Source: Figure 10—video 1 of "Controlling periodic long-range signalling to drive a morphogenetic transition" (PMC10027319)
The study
The authors image cAMP signalling and cell movement in starved Dictyostelium discoideum (AX3) cells as they gather into multicellular aggregates, and combine this with optogenetics, physical blocks and mathematical models to ask how the signalling centre sets the waves.

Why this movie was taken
It follows one aggregate after a rotating cAMP wave has formed, while cells keep arriving. No perturbation is described. Cells express Flamindo2, a reporter whose fluorescence falls as internal cAMP rises. Left panel: intensity-normalised Flamindo2 image (dark = high cAMP, light = low). Right panel: signalling phase of the same field, calculated per pixel from the oscillating signal (red = active, orange = activating, green = inactive, blue = inactivating; other hues are not defined in the caption). White is unexplained in the caption. The printed clock runs from 01:15:05 to 03:30:05 (read as h:min:s, probably since spiral formation); distinct frames are about 20 s apart, inferred from the clock. Scale bar 100 µm.

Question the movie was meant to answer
How are signalling states arranged and moving across the aggregate, and does this pattern change over time as cells accumulate?

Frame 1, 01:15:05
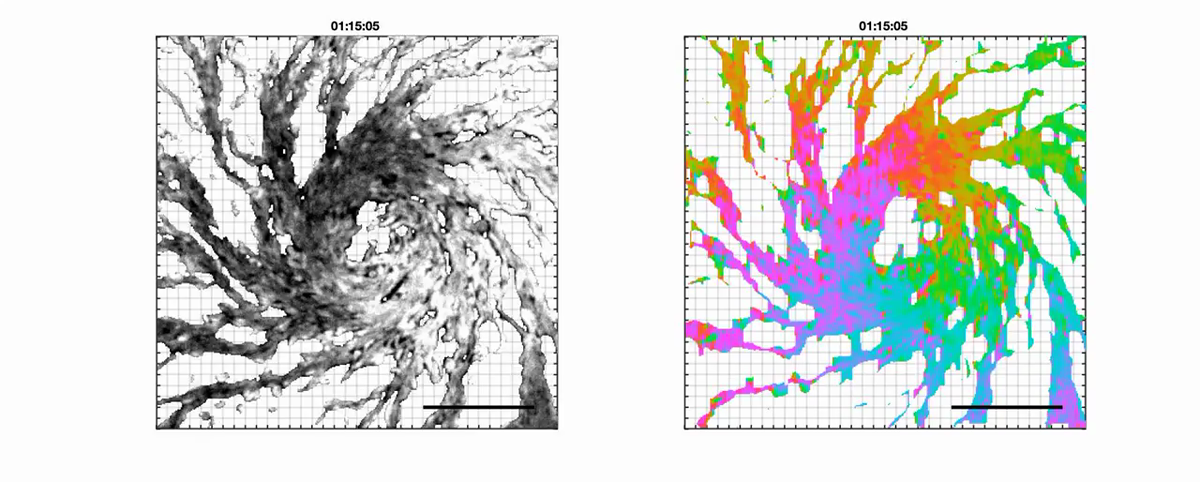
Starved Dictyostelium cells are gathering into an aggregate by relaying cAMP. From other work, extracellular cAMP binds the receptor cAR1 and activates adenylyl cyclase A, so each cell makes and secretes more cAMP and excites its neighbours. The cell then adapts and stays refractory while phosphodiesterases clear the signal. Cells crawl toward each oncoming wave, so waves travelling outward bring cells inward, often head to tail in streams. A wave can also circle continuously, re-exciting cells as they recover. The experiment asks whether this circulation changes as cells accumulate.

Here the aggregate is already a ring of densely packed cells fed by curved streams, around a centre with little or no mapped signal, which may be a cell-free core or masked pixels. Flamindo2 is dim, so cAMP is high, across one side of the ring, and bright on the opposite side. The phase map orders the states around the centre: inactive cells, then activating, active and inactivating cells, closing a full cycle, as expected for a rotating wave. Activating cells lie clockwise of the active ones, predicting clockwise rotation. Outer streams on the active side are still activating, and a distant stream on the inactive side has high cAMP again, probably the spiral's outer arm from an earlier turn.

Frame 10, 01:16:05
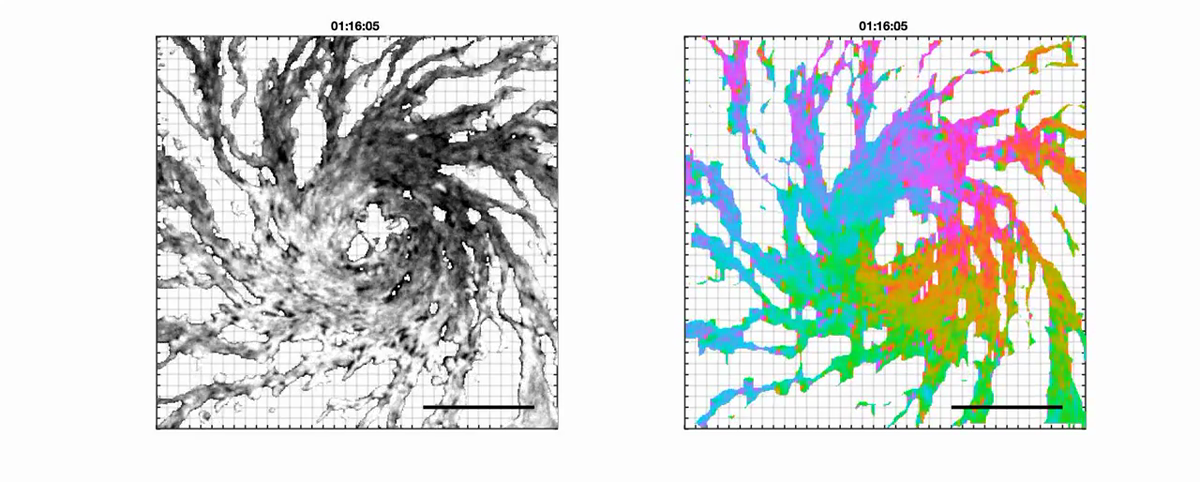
The cAMP wave has rotated clockwise, as predicted, by roughly a quarter to a third of a turn in one minute, which implies about 3 to 4 minutes per turn if the speed holds. Cells ahead of the front, inactive a minute ago, have switched to activating and then active as Flamindo2 dimmed. On the opposite side, cells that had high cAMP have become inactive, with Flamindo2 brightening first next to the core. The ring and streams hardly changed shape meanwhile, so the signal passes from cell to cell faster than cells move. Recovered cells are probably being re-excited by cAMP from their neighbours, while the cells behind adapt and clear theirs.

Outer streams lag the ring: those on the recovering side are still inactivating while cells near the core are already inactive. The distant stream noted earlier has also gone inactive, which supports an outward-travelling spiral arm that would guide cells inward.

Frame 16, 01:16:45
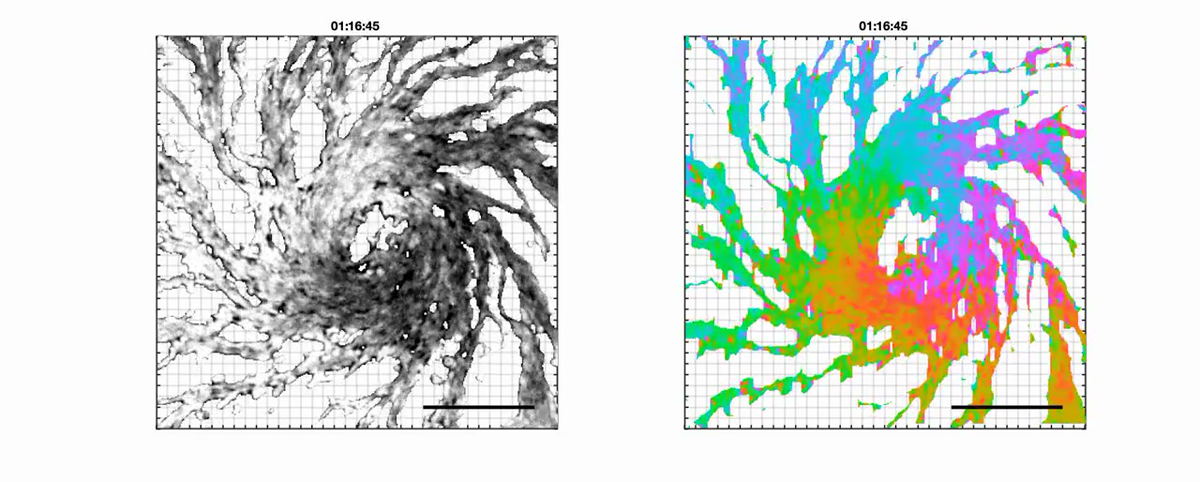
The cAMP wave keeps circling clockwise, covering roughly another fifth to quarter turn in 40 seconds. That suggests about 3 minutes per turn, consistent with the earlier estimate. Cells that were inactive below and beside the core have now activated: Flamindo2 dims first next to the core, then across the adjoining ring. Behind the wave, cells on the opposite side of the ring brighten and pass from inactivating to inactive, so their internal cAMP is falling. Adaptation in these cells probably stops the wave from turning back, while the cells ahead have recovered enough to fire.

Outer streams ahead of the front are still inactive where neighbouring ring cells are already activating or active, and a broad outer stream has only just moved from inactive to activating. This lag again fits a spiral arm spreading outward. The core and streams barely change shape, so this interval shows signal relay and is too short to test the effect of cell accumulation.

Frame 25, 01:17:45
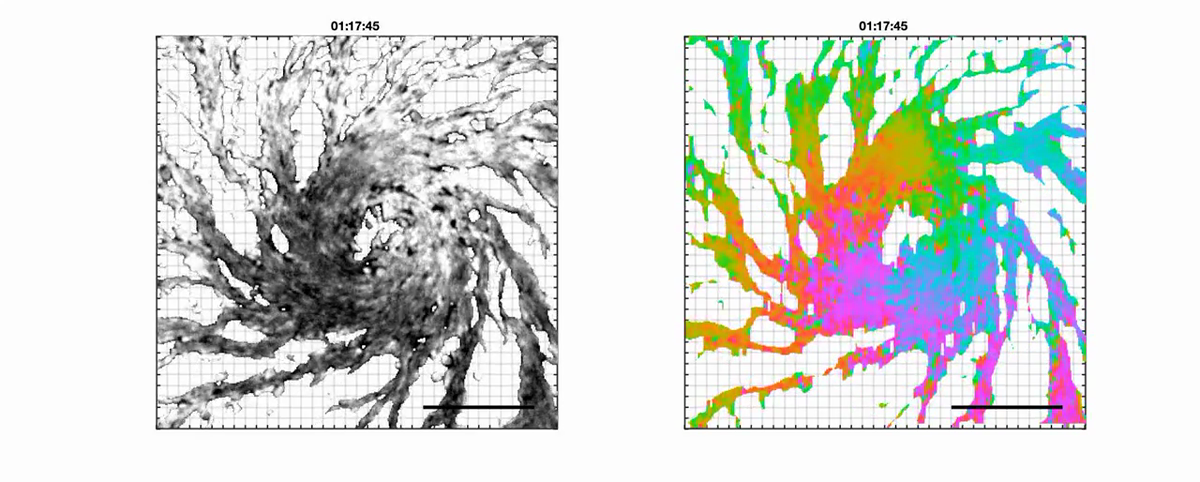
The cAMP wave has swept clockwise through about another third of a turn in one minute, so the roughly 3-minute rotation period holds. Cells on the side of the ring ahead of the front have gone from inactive or activating to active as Flamindo2 dimmed, and those beyond them, still recovering a minute ago, are now activating. The steady advance suggests each sector regains excitability just before the wave returns.

Behind the wave, cells beside the core brighten first and pass towards inactivation, while the streams outside them still have high cAMP. Ahead of it, outer streams remain inactive or activating beside ring cells that have already progressed. Both edges therefore lag with distance, as expected if the rotating core drives an outward spiral arm. Scattered dim cells persist in the recovering zone; they may be out of step or simply express little reporter. Ring and streams barely change shape, so accumulation effects cannot yet be judged.

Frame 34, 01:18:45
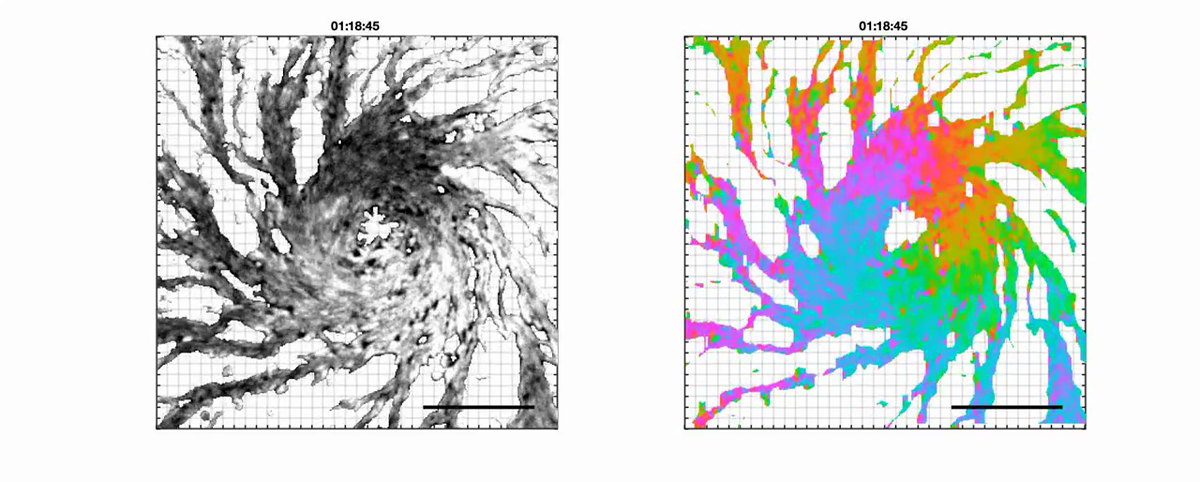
The cAMP wave moves clockwise by another quarter to third of a turn. Together, the intervals so far add up to at least one full turn in 3 min 40 s, so the circuit has probably re-excited the same sectors at a steady period of about 3 minutes. Ring cells ahead of the front, activating or inactive a minute ago, now have high cAMP as Flamindo2 dims. Sectors behind it brighten, starting near the core, and become inactivating or inactive, presumably as adenylyl cyclase adapts and phosphodiesterases remove cAMP.

One broad stream shows the outward relay directly: its base has begun activating and its Flamindo2 is dimming, while its tip is still inactive. On the recovering side, streams keep high cAMP beside ring cells that are already inactivating.

Dim cells now stand out in the newly recovered sector too, which slightly favours low reporter expression over cells firing out of step. The core gap has become more compact, but one minute cannot distinguish cell rearrangement from masking.

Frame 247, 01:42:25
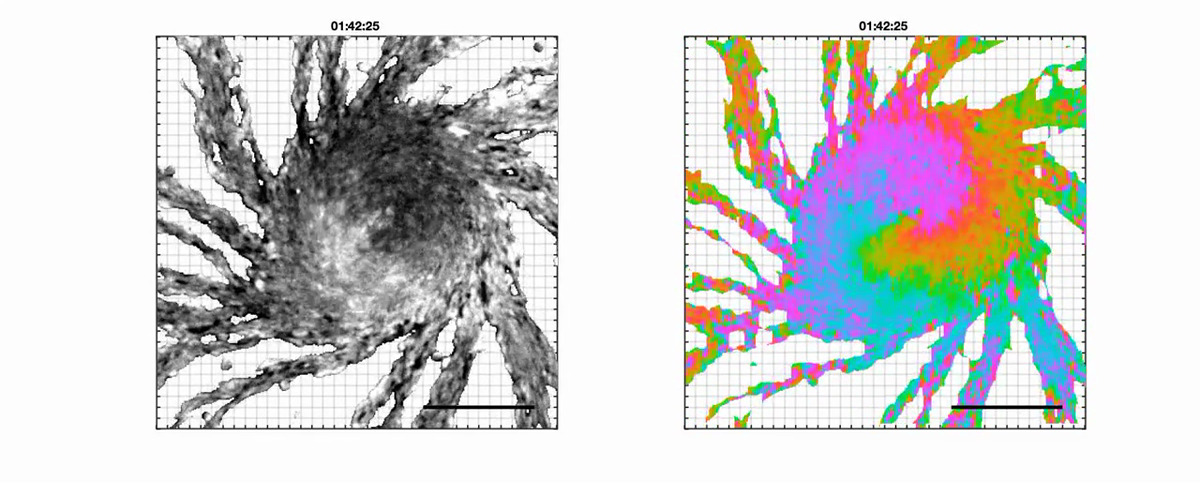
Continued arrivals have turned the open ring into a broader, nearly continuous mound, while the streams feeding it have mostly merged into fewer, thicker cords. Chemotaxis toward the repeated waves probably drove this gathering. Cells with measurable signal now occupy the former core, and the dim cells around it no longer stand out.

The cAMP wave still rotates clockwise, taking roughly 3 min 20 s to 3 min 40 s per turn, so any slowing since the earlier 3-minute estimate is too small to be certain. What has clearly changed is its geometry. The wave previously circled a gap; now activating and active cells form a tongue curling almost to the mound's centre, with recovering cells just ahead of it. The gap therefore isn't needed to sustain rotation: refractory cells behind the wave are probably enough to keep it circulating.

Outer streams still lag the mound, consistent with an outward spiral arm, but their phases are patchier, perhaps from cell movement or noisier phase estimates.

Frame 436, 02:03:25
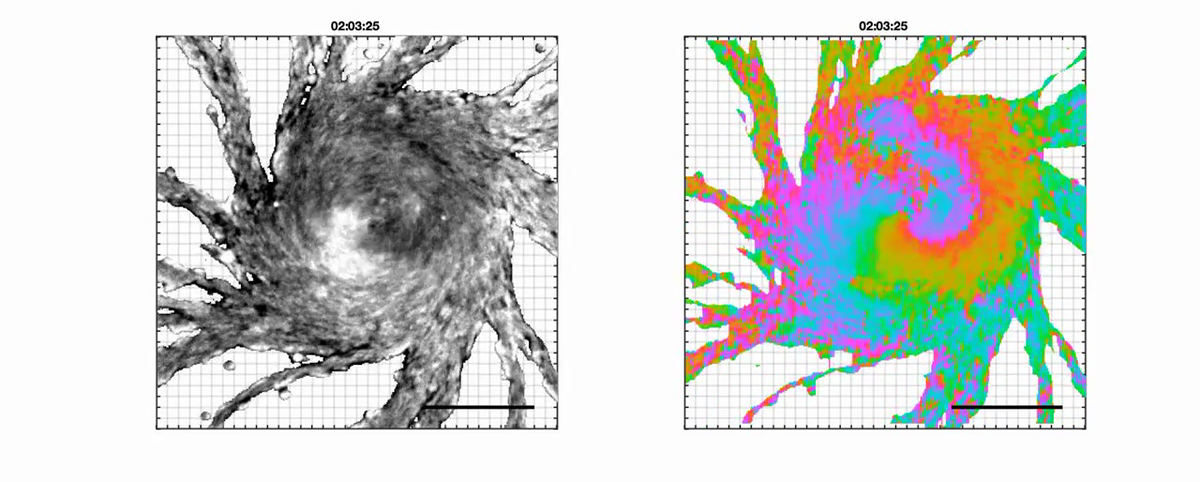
The aggregate keeps gathering cells into a larger, more continuous mound, and one clockwise cAMP wave still organises it, now as a more tightly wound spiral. The mound covers about 40% more area than 21 minutes ago, the gaps at its edge have filled and fewer, thicker streams remain. Cells far out now fire about 2 minutes after cells near the centre, compared with about 1.5 minutes then. Near the centre, activating and active cells curl around a small pocket of cells whose cAMP is already falling, while Flamindo2 shows a compact recovered patch ahead of the front. The wave tip stays within roughly 10 µm of one spot, as it did before, so refractory cells probably still form its functional core.

One turn takes about 3 min 35 s, some 10 s longer than 21 minutes ago. Slowing is therefore modest, perhaps from longer recovery or a changed wave path, which the movie doesn't separate.

Elongated cells along curved paths creep anticlockwise at about 2–4 µm/min, against the wave, as chemotaxis toward each oncoming front would predict. A broken patch of activating and active cells beside the main arm may be delayed firing or phase noise, since Flamindo2 contrast there is weak.

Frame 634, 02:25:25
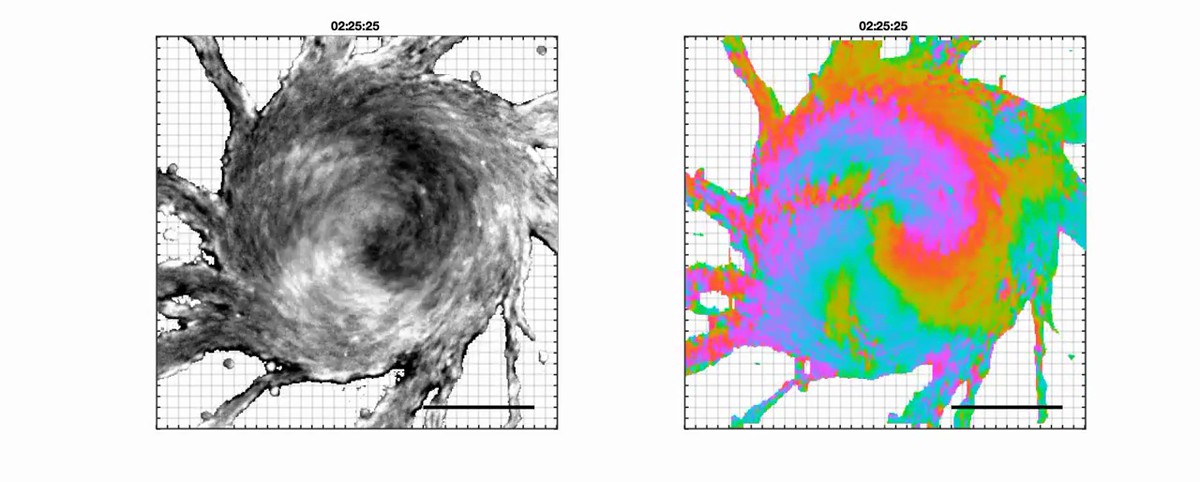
Cells have kept entering the mound, which is broader and more rounded, and fewer separate streams remain, especially along its upper flank. One clockwise cAMP wave organises it again, with an arm reaching from near the centre to the edge, after a disturbed spell at about 02:05–02:15. In that spell the swing of cAMP near the centre weakened, and extra narrow bands of active cells rotated behind the main arm, so some cells fired again after only about 100 s. Fast bands travelling in pairs or threes are known from other aggregates, mostly mutants (PMC6478855); uneven recovery of cells may produce them here.

The main wave nevertheless kept circling and never lost its single-armed order. One turn now takes about 3 min 40 s, slightly longer than before, so the gradual slowing continues as the mound grows. The central pocket of cells whose cAMP is falling widens and narrows within a turn.

Elongated cells form a clearer swirl that moves anticlockwise, against the wave, at about 4–8 µm/min. That is roughly twice as fast as at 02:03, and the outer mound has sped up most, as expected if cells turn toward each oncoming front.

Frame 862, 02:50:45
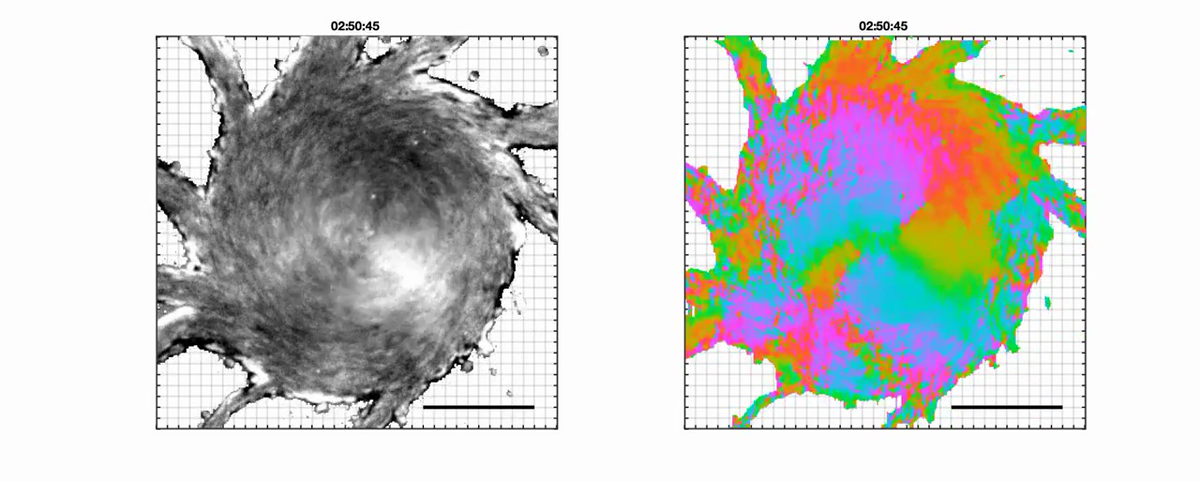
The aggregate has become a rounder mound whose footprint stopped widening at about 02:38 and has since shrunk slightly, so any later arrivals probably pack or pile up. One clockwise cAMP wave still organises it, but extra bands of active cells again rotated with the main arm at about 02:30–02:44, especially in the outer mound. The arm is now less curled: activating, active and recovering cells form broad sectors meeting close to the centre. Flamindo2's clearest swing is in the inner mound, where a compact recovered patch circles the centre; outer phases are patchier, where contrast is weak.

One turn takes about 3 min 50 s, against 3 min 17 s at the start. The rotation has therefore slowed gradually, perhaps because cells recover more slowly.

Below the centre, a small group of cells activates before the main front reaches it and sweeps clockwise ahead of it, still separate. It persists over several frames, so it is probably more than phase noise, perhaps locally early recovery.

The thin streams at the lower right are gone, probably absorbed. Cells throughout the mound circulate anticlockwise, against the wave, at about 4–5 µm/min, perhaps faster at the edge.

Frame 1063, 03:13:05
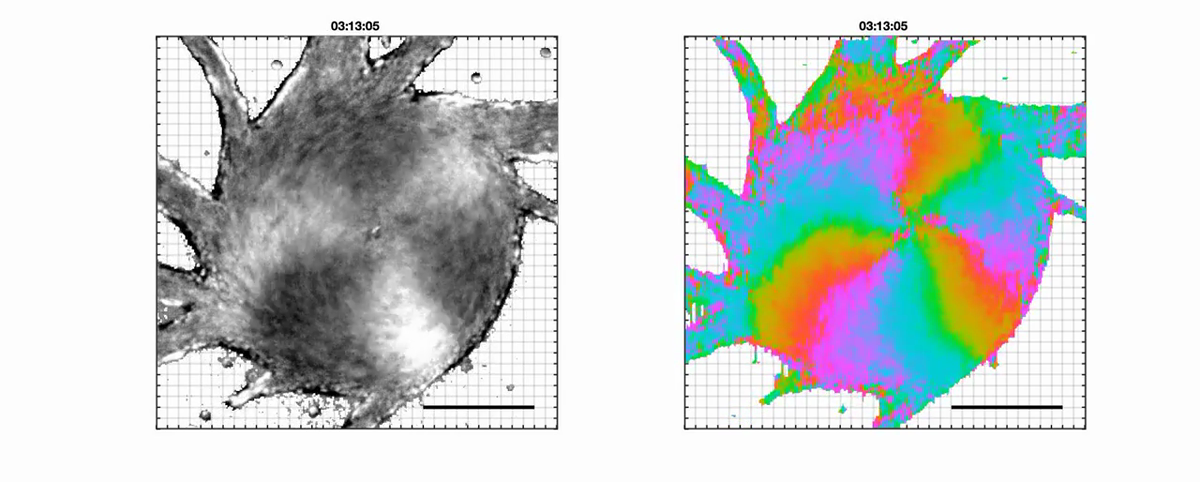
The mound has switched from one rotating cAMP wave to three clockwise arms. From about 02:51 the front broke beside the early-firing group at the lower left, and its free end became a second wave tip. The group itself swept on as a separate crescent, and by about 02:54 the crescent's inner end in the upper mound was a third tip. The opposite-handed ends ran out to the mound's edge and vanished there. The three remaining tips drew in to within about 40 µm of the centre by 03:03, so the outer mound became three-armed before the core did.

Cells fired faster during the switch, every 3 minutes or so instead of 3 min 50 s, and now fire every 3 min 25 s. Each arm covers only a third of a turn in that time, so a full circuit takes about 10 minutes. Cell recovery may set the lower limit, since elsewhere cells respond less to cAMP pulses under 3 minutes apart (PMC4938087).

Arm number also rises in tgrB1/tgrC1 mutant aggregates (PMC6478855), and low excitability favours many arms in a neuron-network model (PMC3732196); that cause is untested here.

Phases are smoother in the outer mound, while cAMP swings at the very centre have faded. The mound's footprint did not grow meanwhile, and several upper-right streams have become one.

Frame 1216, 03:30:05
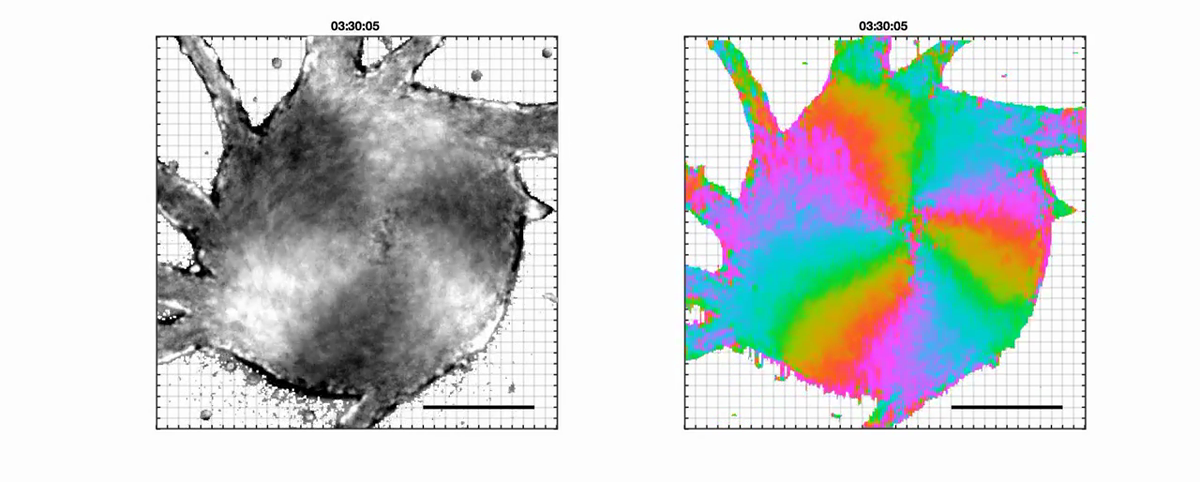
Three cAMP arms still rotate clockwise 17 minutes on, so the multi-armed state is stable rather than a brief break-up. The arms are now straighter and more evenly spaced, running from near the centre almost to the mound's edge. Cells far out fire only some 10–25 s after cells further in, against about 2 minutes when the single spiral was most tightly wound. Each arm advances a third of a turn per firing cycle, which has lengthened again from about 3 min 25 s to 3 min 40 s, so a full circuit takes about 11 minutes. A gradual lengthening of cell recovery could explain this, as in the single-armed phase.

Nearly radial fronts should guide cells mainly around the mound rather than inward, and that is how they move. The outer mound circulates anticlockwise, against the waves, at about 5 µm/min and the inner mound at about 2 µm/min, with no measurable net inflow. Cells at the meeting point keep patchy phases and a granular texture because their cAMP swings are weak, roughly half those of the outer mound.

Stream inflow is dwindling: the thin lower-left stream is gone and the right-hand one is a stub, and the mound's footprint hardly changes. The broad upper-right stream still lags the neighbouring mound. Three arms thus persist without further spreading of the mound; what caused them is untested.

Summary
Starved Dictyostelium cells relay cAMP, adapt, recover and fire again, so a wave can circulate indefinitely without a dedicated pacemaker. From 01:15 a single clockwise wave circled a gap in a ring of cells, one turn taking about 3 min 17 s, and outer streams lagged the ring, as expected of an outward spiral arm that guides cells inward. The gap filled within about 10 minutes and the wave kept turning, so rotation needed no hole; refractory cells probably held the core. Until about 02:50 one wave organised a growing mound. It wound more tightly until about 02:10, then loosened, while its turn slowed to 3 min 50 s. Extra bands of active cells rotated with it at about 02:05–02:15 and 02:30–02:44. Cells moved the opposite way, anticlockwise, at about 2–3 µm/min early and 4–8 µm/min by 02:25. Between about 02:51 and 03:04 the front broke, two more wave tips formed and the three drew together at the centre. The three arms persisted to 03:30, straighter and more evenly spaced. Cells fired about every 3 min during the switch and 3 min 40 s at the end, but a full circuit of one arm lengthened to about 10–11 minutes.

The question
The movie answers this clearly for pattern and only partly for its link to accumulation. Inactive, activating, active and inactivating cells follow one another around the centre, and the whole sequence rotates clockwise (01:15:05–01:18:45). It first circles a gap, then winds into a filled mound (01:42:25–02:25:25), broadens into sectors (02:50:45), and finally repeats three times per circuit (03:13:05, 03:30:05). The firing rhythm slowed by about 17%, quickened as the arms multiplied, then slowed again. The mound's footprint roughly tripled, but it peaked near 02:38, before the split, and shrank slightly afterwards. Growth in area therefore did not coincide with the switch, although cells may still have piled up. One unperturbed aggregate cannot show that cell number caused the change, since developmental time advanced too.

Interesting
1. Early-firing cells below the centre (02:50:45) lie where the second tip appears a minute later, and their activity sweeps on as the crescent that gives the third. The sequence is visible; that the patch caused the split is a guess. Test: trigger or silence such a patch optogenetically.

2. The cycle count around the centre rose from one to three because same-handed tips gathered at the centre while opposite-handed ends left at the mound's edge. The count and route are well supported, though exact times are good only to a minute or two. Why tips of one hand are drawn together is unknown. Test: compare with models of reduced excitability, in a mound that also rotates.

3. The outer mound's lag behind the centre rose from about 1 to 2 minutes as the spiral wound, then fell below half a minute as the arms straightened. Over the same time slow inward drift, about 1 µm/min early, became unmeasurable while circulation against the wave continued. Guidance may thus have shifted from gathering cells to circulating them. Confidence is good for wave shape and circulation, moderate for inflow. Test: track sparsely labelled cells before and after splitting.

